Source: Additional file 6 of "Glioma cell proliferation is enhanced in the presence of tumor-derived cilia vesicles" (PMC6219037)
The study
The authors made human patient-derived glioblastoma (brain tumour) cell lines whose primary cilia carry a stable fluorescent tag. They filmed the cilia in living, proliferating cultures, and separately studied how cilia relate to tumour cell growth.

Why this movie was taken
It is one of a set of time-lapse recordings describing how tagged cilia behave in several clones. The cells are L0 glioblastoma cells, clone F5, grown attached to a glass-bottom dish at 37 °C and 5% CO2, with no drug treatment mentioned. Green is Arl13b:GFP, full-length mouse Arl13b (a membrane-bound GTPase found in cilia) fused to GFP, inserted by piggyBac transgenesis; it marks the primary cilium. No nuclear dye is mentioned for this movie and only green is seen, so the cell body is not separately marked. Single panel, epifluorescence, 40× air objective, 1 s exposure. The caption says one image every 10 min over 24 h, but the file has only 80 frames, about 13 h at that interval, so the exact time span is unsure. No clock is printed. Scale bar 5 µm.

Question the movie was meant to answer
How do the shape, length and position of a labelled cilium behave over hours in a living glioblastoma cell?

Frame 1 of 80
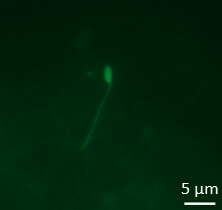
A glioblastoma cell is holding out a single, fully assembled primary cilium, an antenna-like extension of the plasma membrane around a microtubule axoneme that grows from the mother centriole. Intraflagellar transport carries building material to the tip and returns cargo, so length reflects the balance of assembly and disassembly; in most dividing cells the cilium is dismantled before mitosis. Arl13b is held in the ciliary membrane by its lipid anchor, so Arl13b:GFP outlines that membrane rather than the axoneme itself. The movie asks how stable this organelle's length, shape and position are over hours in a proliferating tumour cell.

The cilium is long, roughly 14 µm in total, with a gently curved shaft of about 11 µm ending in a swelling about 3 µm long and 1 µm wide. Arl13b:GFP is far brighter there than along the shaft, showing that membrane or protein has collected at that end. I think this is a bulged distal tip, where cargo can accumulate if return transport lags, but without a basal body marker the base is not identified. Extra Arl13b lengthens cilia in other cells, so the tag may contribute. The faint spot beside the swelling could be a shed vesicle or unrelated; the surrounding haze is probably out-of-focus cell material.

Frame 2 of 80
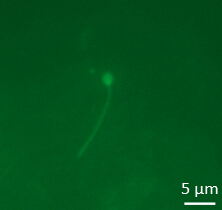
The cilium stays intact over about 10 minutes, but its membrane swelling changes shape: the elongated bulge of about 3 by 1 µm becomes shorter and rounder, about 2.1 by 1.5 µm. The Arl13b-rich membrane there is evidently deformable. Rounding would fit membrane tension pulling in a loosely supported bulge, perhaps as the axoneme or cargo inside shifts, although tilt or slight defocus could exaggerate it.

The shaft bows more, and its thin end lies about 1.4 µm farther out. The visible shaft therefore measures about 12.5–13 µm instead of 11, but the far end of the bulge retreats about 1 µm toward the shaft at the same time. The whole cilium, bulge included, gains only about 0.5 µm, so this looks more like movement and bulge reshaping than growth of the axoneme. Primary cilia usually lack the machinery for active beating and are commonly modelled as passive elastic beams [PMC7105448], so the bending is probably passive, driven by cell movement or fluid.

The small spot remains separate, and no new shedding is visible. The whole field brightened, so this frame cannot show whether Arl13b:GFP increased.

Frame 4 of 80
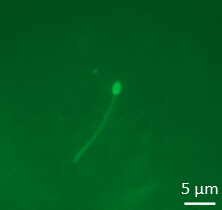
The cilium keeps its length but swings and straightens, so over roughly 20 minutes its axoneme behaves as a flexible rod in a moving cell. The shaft stays near 12.5–13 µm, with no sign of continued growth or disassembly. The swollen end moves about 2 µm, mostly sideways, and the hook at its neck unbends; the thin end shifts only about 1 µm, along the cilium's axis. This larger sweep mildly favours the swelling as the free distal tip, although cell crawling could carry the base along too.

The Arl13b-rich swelling narrowed again, then broadened into an oval of about 2.2 by 1.5 µm. Its rounding was therefore reversible, which weakens my membrane-tension explanation: a flattened bulb turning to different views, with focus changes, fits equally well. It stays attached, so the cell has not shed it. The separate spot moves much less and the gap widens, arguing against a firm tether. The stronger GFP signal comes with sharper focus and brighter surroundings, so it does not establish Arl13b recruitment.

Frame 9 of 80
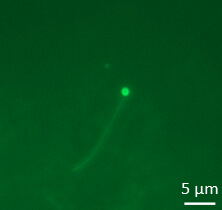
The cilium's swollen end changes shape abruptly. After four frames as an oval to elongated capsule, drawn out to about 3 by 1 µm, it becomes a compact ring about 1.4–1.8 µm across within roughly 10 minutes and stays so in the next frame. Arl13b sits in membrane, so the dark centre suggests an Arl13b-rich envelope around a lumen or cargo. The capsule has probably tipped toward the viewing axis: end-on it would look small, ring-like and brighter, as it does here although the surroundings dim. A hollow, elongated bulb therefore fits better than the flattened one I suggested earlier. True rounding or a tightly curled tip remains possible.

The shaft gradually lengthens to about 14.5 µm while its thin end bends into a shallow hook. Roughly 2 µm in 50 minutes is compatible with axoneme extension, but a changing tilt could contribute. The bulb remains attached; the separate spot drifts independently and fades.

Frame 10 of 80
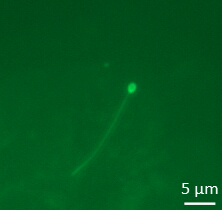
The cilium reorients as a whole, and its Arl13b-rich bulb turns partly back toward a side view. The ring opens into an oval of about 1.9 by 1.4 µm, its long axis roughly in line with the shaft. The rim stays brighter than the interior, but peak Arl13b:GFP signal falls although the surroundings do not dim. That is what a tilted hollow capsule should do as its walls stop overlapping along the viewing axis, so this supports tipping over true rounding or a curled tip, though membrane reshaping is still possible.

The visible shaft also lengthens from about 14.5 to 16 µm as the two ends move apart and the thin end's hook straightens. Mammalian primary cilia generally grow much more slowly than 1.5 µm in 10 minutes, so the shaft is probably lying flatter, which weakens my earlier suggestion of axoneme extension. The bulb again moves farther than the thin end, about 1.3 versus 0.7 µm, and remains attached.

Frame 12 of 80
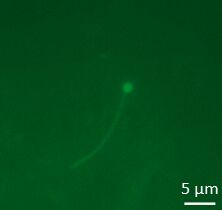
The cilium bends further and then shifts as a unit, with no clear sign of disassembly. In the first 10 minutes the Arl13b-rich bulb moves about 0.9 µm back toward the nearly stationary thin end, and the shaft bows most strongly nearer that end. In the next 10 minutes both ends move together by about 1 µm, as expected if the cell carries the cilium along. The end-to-end shaft distance drops from roughly 15.6 to 14.5 µm, but the length along its curve falls only slightly, to about 15–15.5 µm, so most of that drop is bending rather than axoneme loss.

The bulb becomes round, about 1.6 µm across, while still attached. It rounds as it dims, whereas end-on tipping should have brightened it, so this weakens my tipping argument, and membrane rounding is possible again. The later blur and the loss of its dark centre are probably defocus, since the shaft and surroundings also fade; Arl13b need not have left.

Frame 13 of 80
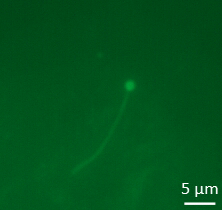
The cilium partly unbends and spans a greater distance, while its Arl13b-rich bulb stays round, about 1.6 µm across, and attached. The two ends move apart: the thin end shifts about 1 µm outward and the bulb about 0.5 µm the other way. The shaft straightens nearer the bulb but keeps a bend close to the thin end. Its length along the curve rises from about 15–15.5 to 16–16.5 µm, close to the value three frames earlier. A loss and regain this quick is more easily explained by the shaft leaving and re-entering the focal plane than by axoneme turnover, though small length changes cannot be excluded.

Here the thin end moves farther than the bulb, so my use of sweep size to identify the bulb as the free tip is weaker. The bulb and shaft brighten along with the surroundings, so added Arl13b is not shown. The separate spot drifts away, again arguing against a tether.

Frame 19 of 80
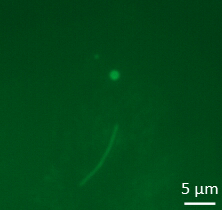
The cilium sheds its Arl13b-rich bulb. The bulb is still joined at frame 15, where the shaft meets it off-centre, but within the next 10 minutes a dark gap of about 8 µm lies between them, with no strand detectable across it. The bulb then drifts on its own path, staying round and about 1.6 µm across, so it is probably a sealed vesicle. This makes the bulb very likely the distal tip, resolving my earlier doubt.

The shaft shortens from about 16.5 to 11.5 µm in that one step, then holds for 30 minutes, so this is not progressive disassembly. The bulb itself moves only about 2 µm during the break, so the gap opens mainly because the shaft end withdraws. The remaining shaft becomes about 1.6 times brighter along its length at similar focus, and its summed Arl13b:GFP does not fall although 5 µm of length has gone. No other fragment appears. A membrane extension drawn out beyond the axoneme tip therefore probably broke at the bulb and recoiled into the shaft, which would make my flatter-lying explanation incomplete; cutting off a 5 µm segment of axoneme and membrane fits less well, but the axoneme is not labelled.

In other cells, actin drives tip excision, sometimes before cilium loss and cell-cycle re-entry [PMC9438925]; neither actin nor cell-cycle state is visible here.

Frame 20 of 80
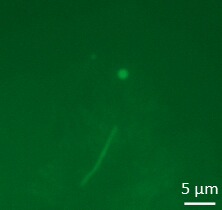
The shed bulb stays near the remaining cilium, moving far too little to be floating free. It shifts about 1.4 µm, stays round at roughly 1.6 µm, and its gap from the shaft end goes from about 8.5 to 9 µm. That is not a steady departure, because the gap had already opened to about 10.5 µm ten minutes after the break and then closed again. A vesicle this size diffusing freely in medium should wander tens of micrometres in 10 minutes, so my earlier "drifts on its own path" needs qualifying: it is probably stuck to a cell surface or the dish, or held by a strand too faint to see. Uptake by a cell is another possibility. The small spot moves about 0.5 µm the other way, so the two are not simply carried together.

The cilium shows no regrowth or new bulb. Its outer part straightens while a bend remains nearer the presumed base, again fitting passive bending of an axoneme. Its length, about 11 µm, is perhaps 0.5 µm lower, too small a change to call disassembly given possible tilt. The bulb's signal persists, consistent with a sealed vesicle retaining Arl13b.

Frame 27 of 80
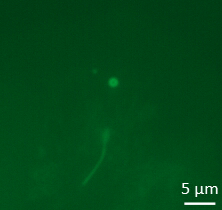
The cilium gathers a bright, Arl13b-rich knob at the end that shed the last one. The end first looks blurred and slightly wide, shows a compact knob about 10 minutes later, then draws out to roughly 2.3 by 1 µm, similar in outline to the bulge in frame 1 but dimmer than the shed vesicle. Having the knob at this end again strengthens its identity as the distal tip. Total length stays near 10–11 µm apart from a brief dip, so the knob occupies the last part of the shaft rather than adding to it. The summed Arl13b:GFP of the cilium stays close to its earlier level once focus is allowed for, so the knob does not need new supply. It could be membrane regathering at the tip, perhaps helped by extra Arl13b, or the last micrometre or two curling or tilting out of the focal plane. Shedding has not so far led to cilium loss.

The shed bulb stays round, about 1.5 µm across, and becomes a ring when focus sharpens, fitting a membrane-bound vesicle. Since a sphere can look this way, my end-on capsule explanation for the earlier ring was unnecessary. The vesicle moves only about 2 µm net and jitters back and forth, again suggesting attachment or confinement.

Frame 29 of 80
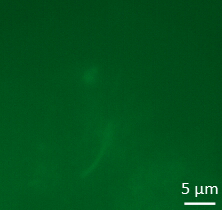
The shed tip vesicle probably breaks out of its confinement. It first moves about 1.4 µm toward the cilium, then about 5 µm away within 10 minutes, ending beside the small spot, which probably forms one edge of the blurred pair. That single step exceeds its roughly 2 µm net movement over the previous 70 minutes, so any attachment has slipped, or a moving cell surface has carried it; a lasting fixed anchor now looks unlikely. The jump leaves a gap in tracking, so the blur could instead be a different body, the vesicle having floated off.

The Arl13b:GFP signal is weaker and spread out, but the cilium blurs too, so the vesicle need not have burst or lost Arl13b.

The cilium persists, shifting about 1 µm as a unit. Its end-to-end span dips from about 9.7 to 8.5 µm and returns, more like tilt or defocus than axoneme turnover. Its distal end is too diffuse to tell whether the rebuilt bulge remains.

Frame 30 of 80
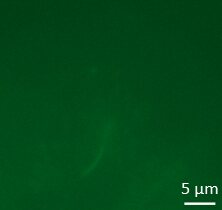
The shed vesicle has probably left the focal plane or been carried away: the larger, blurred body disappears within about 10 minutes, while the small spot beside it stays within about 0.5 µm of its former position. This supports reading the earlier blur as two separate bodies, and fits the vesicle having come loose rather than being held in place. Bursting could also disperse its Arl13b-rich membrane, and uptake by a cell could move it, but neither is visible. The general dimming alone does not explain the loss, since the fainter spot is still detectable.

The cilium persists. Its presumed basal half is a sharp, curved line, with the thin end almost stationary, while the distal half fades into a diffuse patch where the tip was. The axoneme's outer part therefore probably tilts out of focus, so the slightly shorter span, about 9.6 to 8.7 µm, is not evidence of disassembly. The patch could be the rebuilt bulge seen out of focus, but its shape is unresolved.

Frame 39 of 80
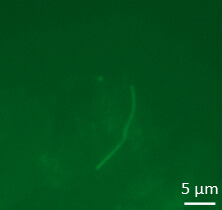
The cilium survives the loss of its tip and probably grows again. At first its outer half comes back into focus, taking the visible length from about 8.5 to 12.5 µm in 30 minutes, which is mostly a change of tilt. It then reads about 13.5, 14, 14.5 and finally 15.5 µm by frame 39. This steady rise fits axoneme and membrane extension better than the earlier jumps did, although further flattening could account for part of it.

The distal tip is now slender and sharp, without a bulge. The "rebuilt" bulge was therefore transient, absorbed into the shaft, or partly a steeply tilted tip.

The shaft bends tightly about 6–8 µm from the presumed base, then its outer half swings into a shallow S, the tip moving about 3.5 µm and the base about 1 µm. This supports a free tip; the straighter basal part may be braced by the cell or a ciliary pocket. The shed vesicle does not reappear with sharper focus, so it was probably carried away or lost.

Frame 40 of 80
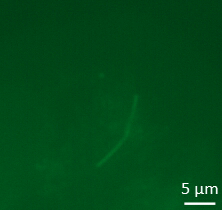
The cilium's outer half swings from a shallow S into a single smooth arc, and about 2 µm drops out of its visible length, from roughly 15.5 to 13.5 µm in 10 minutes. The tight bend also opens, as expected of a flexible axoneme relaxing or being pushed by its surroundings. Tilt probably accounts for most of the shortening: the tip region may have swung out of focus, since Arl13b:GFP dims along the shaft and the background falls too. Rapid axoneme disassembly is less likely. A second tip excision is possible, because the end looks blunt and slightly wide, but no detached fragment is visible.

The presumed base, the bend and the small separate spot all shift about 0.5–0.7 µm in broadly the same direction, which suggests cell movement or stage drift rather than a ciliary response. This abrupt reversal weakens my case for regrowth by frame 39, as changing tilt can evidently mimic gains of that size.

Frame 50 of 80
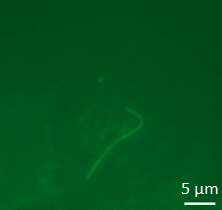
The cilium keeps its outer end and folds it into a hook, so my suggestion of a second tip excision at frame 40 now looks wrong. A thin segment curving back beyond the bend is already faintly visible 20 minutes later, and sharpens as the whole cilium comes into focus. Visible length goes from about 13.5 to 15 µm, holds near 17 µm for some 30 minutes, then reads about 16.5 µm. Tilt probably explains the first recovery; the plateau above frame 39's 15.5 µm leaves room for slow net growth, but does not prove it.

The bend tightens to a radius near 1 µm, about 4–5 µm from the tip, while the basal part bows and then straightens. In other mammalian cells, primary axonemes lose microtubules distally, which could make the outer segment easier to bend; tip contact with a surface could also hold the hook. The base moves about 2.7 µm overall, probably with the cell. No bulge re-forms.

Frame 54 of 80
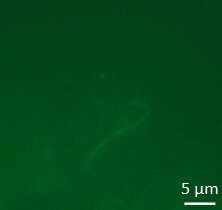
The cilium keeps its full length while its hook tightens, migrates and opens again, so bending dominates here rather than assembly or disassembly. Its curved length dips from about 16.5 to 15.5–16 µm, then returns to about 17 µm and stays there. Tilt could account for this small fluctuation.

At first the basal shaft straightens and the bend sharpens to a radius of roughly 0.5 µm, only 2–2.5 µm from the tip. The folded-back arm then lengthens to about 3.5 µm, and the bend broadens into an arc as the shaft regains its S. A bend that travels along the cilium is not a fixed hinge or break in the axoneme, and the swinging arm weakens my idea of lasting tip contact. Cell movement and surrounding drag probably load an elastic axoneme, though a softer distal segment remains possible.

The base moves about 2 µm, probably with the cell. The final Arl13b:GFP dimming affects the separate spot too, so defocus explains it better than Arl13b loss.

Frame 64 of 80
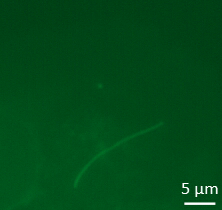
The cilium unfolds its hook and probably extends, then abruptly loses most of the gain from its outer end. Its curved length rises from about 17 to 19–19.5 and then 22 µm in 70 minutes. Tilt may exaggerate this, but the overall rise makes net extension more plausible. The outer arm carries only about half the Arl13b:GFP per length of the basal shaft, and the summed signal does not rise above that of the sharp hooked cilium, so the arm may be a thin membrane extension rather than a fully built axoneme.

Within the next 10 minutes length falls to about 16.5–17 µm. Nearly all the loss lies beyond the bend, where the arm shortens from roughly 9 to 3 µm while the basal part stays constant. The new end is sharp and in focus, no fragment appears, and the summed Arl13b:GFP is not reduced; instead the remaining arm becomes nearly twice as bright per length. Retraction of the thin extension into the cilium therefore fits better than tip excision, which should have removed signal. At 0.5 µm per minute it is far quicker than the gradual resorption of about 0.02–0.03 µm per minute reported in kidney cells [PMC6699714]. A steeply tilted or folded arm would also keep its signal, so that remains possible, as my mistaken frame 40 suggestion warns.

Twenty minutes later the shaft is a smooth arc of about 18 µm with no bulge, so the cilium persists. Its base moves about 3.5 µm, and the separate spot about 1.7 µm broadly the same way, suggesting shared drift plus cell movement.

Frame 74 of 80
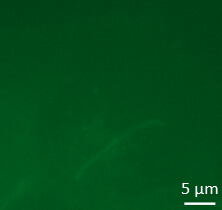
The cilium enters a steady phase: it neither regrows to its earlier 22 µm nor disassembles, while its shaft flexes. Its curved length reads about 18 µm, briefly near 19, then 17–18 µm, a spread that tilt and blur could produce. The axoneme straightens almost completely by frame 71, then its outer third bows again with the tip curving over. This reversible bending fits an elastic axoneme loaded passively by cell movement or surrounding flow.

When straight, the cilium is sharp along its whole length, so it lies nearly flat and still ends at about 17–18 µm. The missing outer arm has not returned in roughly two hours, which favours real shortening over the folding I kept open. Because Arl13b:GFP was kept when the arm went, and no fragment was seen, retraction of a membrane extension remains likelier than tip excision. The tip stays slender, so bulging and shedding are not a regular cycle here.

The base wanders only 1–2 µm, probably with the cell. Arl13b:GFP fades twice, but the separate spot fades too, so this is defocus rather than protein loss.

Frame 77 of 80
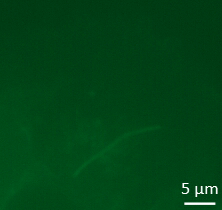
The cilium stays assembled and continues to flex, with no new bulge, shedding or clear length change. The downward curl at its tip straightens, leaving a gentle bend about 6 µm from the tip between two straighter stretches. This again fits an elastic axoneme that yields to passive forces and recovers, rather than one being taken apart.

Length along the curve reads about 17 µm, then about 16–16.5 µm in the last two frames. The cilium is sharper at the lower value, so some of the earlier length was probably blur at the ends; slight tilt or a small loss at the tip also remains possible. Both readings stay well short of 22 µm, which further supports real loss of the outer arm.

Arl13b:GFP nearly fades from the outer third after 10 minutes but returns along the whole shaft in the next frame, so that part had left focus rather than lost protein. The base, tip and separate spot each move less than 1 µm, suggesting only minor cell movement or drift.

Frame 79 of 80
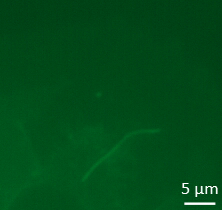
The cilium buckles more sharply as its presumed base moves toward its tip, so its shape now seems to be driven from the cell end. In the first 10 minutes the base shifts about 0.9 µm while the separate spot hardly moves, which points to movement of the host cell rather than stage drift. The bend, about 6 µm from the tip, tightens to nearly a kink. In the next 10 minutes the base and spot both shift about 0.7–0.9 µm, so drift may contribute, and the bend rounds slightly.

The tip moves less than the base, probably because drag or contact holds it back, again showing that the more mobile end need not be the free one.

Length along the curve reads about 15.5–16 µm, against 16–16.5 before. Both ends are sharp, but a small tilt would explain this; slow loss at the tip is possible but unproven. Arl13b:GFP continues without a break through the bend, giving no sign of severing. No bulge forms.

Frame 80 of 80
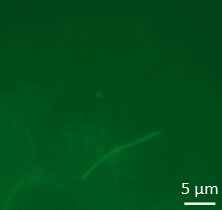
The cilium relaxes its sharp bend within about 10 minutes, so the near-kink was reversible elastic bending rather than a break in the axoneme. The middle of the shaft sweeps about 1.5 µm sideways, leaving a gentle arc roughly 7–8 µm from the tip, while the base and tip each move less than 0.5 µm and stay about 14.7 µm apart. Because the bend opened without the base backing away, my account of buckling driven from the cell end is at best partial; local fluid movement or contact along the shaft probably contributes.

Length along the curve is about 15 µm, only slightly below the last reading, but it ends a decline. When the cilium lay straight and sharp at frame 71 it was about 3 µm longer, and here it is again nearly straight and sharp from end to end. Enough tilt to hide 3 µm would have blurred part of it, so the cilium has probably shortened slowly over the last 90 minutes. That is about 0.03–0.04 µm per minute, close to the gradual resorption of roughly 0.02–0.03 µm per minute seen in kidney cells [PMC6699714]. Arl13b:GFP stays continuous, and no bulge or fragment appears.

The cilium thus ends near its starting length of about 14 µm after one clear bulb shedding, one abrupt retraction of its outer arm and this slow decline. It never fully disassembles, so here tip loss did not lead to cilium loss. Whether the decline begins resorption is unknown, as is cell-cycle state.

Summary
A glioblastoma cell maintains one primary cilium, an axoneme sheathed in Arl13b-bearing membrane whose length reflects the balance of assembly, disassembly and tip loss. Times assume 10 min per frame. The cilium begins about 14 µm long with an Arl13b-rich bulb at one end. The bulb switches between capsule, ring and round forms while attached, and the shaft reaches about 16.5 µm.

At about 2.3–2.5 h the bulb detaches as a probable vesicle, and the shaft drops to about 11.5 µm in one step while keeping its summed Arl13b:GFP, so it probably recoils. The vesicle lingers nearby until about 4.7 h, then disappears. A bright knob appears at the tip between about 3.5 and 4.3 h, but the tip is slender when it is next sharply in focus, from about 5.5 h.

The cilium then hooks, unhooks and probably extends, reaching about 22 µm near 10 h. It loses about 5 µm within the next frame, without a visible fragment or loss of summed Arl13b:GFP. It then flexes at about 18 µm and shortens slowly by about 3 µm in the last 90 minutes, ending at 13.2 h near 15 µm. It never fully disassembles, and Arl13b:GFP persists to the end.

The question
The movie answers partly. Shape changes within 10 minutes: the cilium bows, hooks (frames 50–54), straightens (frame 71) and recovers from a near-kink (frames 79–80), consistent with passive bending of an elastic axoneme. Position shifts by micrometres, probably through cell movement and some drift. Length is not constant. Bulb shedding (frames 15–16) is clear and coincides with sudden shortening; growth to 22 µm, its abrupt reversal (frames 54–64) and the slow final shortening (frames 71–80) are probable.

Small length changes between single frames are unreliable because single-plane imaging hides tilt. Without basal body, axoneme or cell-body markers, base identity and the cause of movement are inferred. One cilium, with uncertain timing, cannot show what is typical.

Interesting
First, the cilium sheds an Arl13b-rich tip yet persists for more than ten hours. Other recordings from this study also show a tip bulb coming off: in one of the same clone the shaft keeps most of its length, while in a clone C6 cilium the long shaft then withdraws within about 20 minutes, so shedding and retraction can be separate steps. Tip release may dispose of excess membrane or signal to other cells, rather than start ciliary resorption. Detachment is certain; function is a guess. Actin inhibition, an axoneme marker, a cell-cycle reporter and vesicle isolation could test this, with a low-expression or different ciliary tag checking whether extra Arl13b causes bulging.

Second, both sudden shortenings leave the remaining shaft brighter, with no drop in summed Arl13b:GFP. This suggests thin membrane drawn out beyond the axoneme and then pulled back, rather than a long segment cut off. I am fairly sure that the signal is kept, but less sure of the mechanism, because tilt also conserves signal. Fast volumetric imaging of membrane and tubulin together would distinguish these.

Third, the hook bends tightly, moves along the outer shaft and opens, arguing against a fixed break. The distal part may be softer, with fewer microtubules or little axoneme. The bending is clear; softness is speculative. Electron tomography and controlled-flow bending could test it.

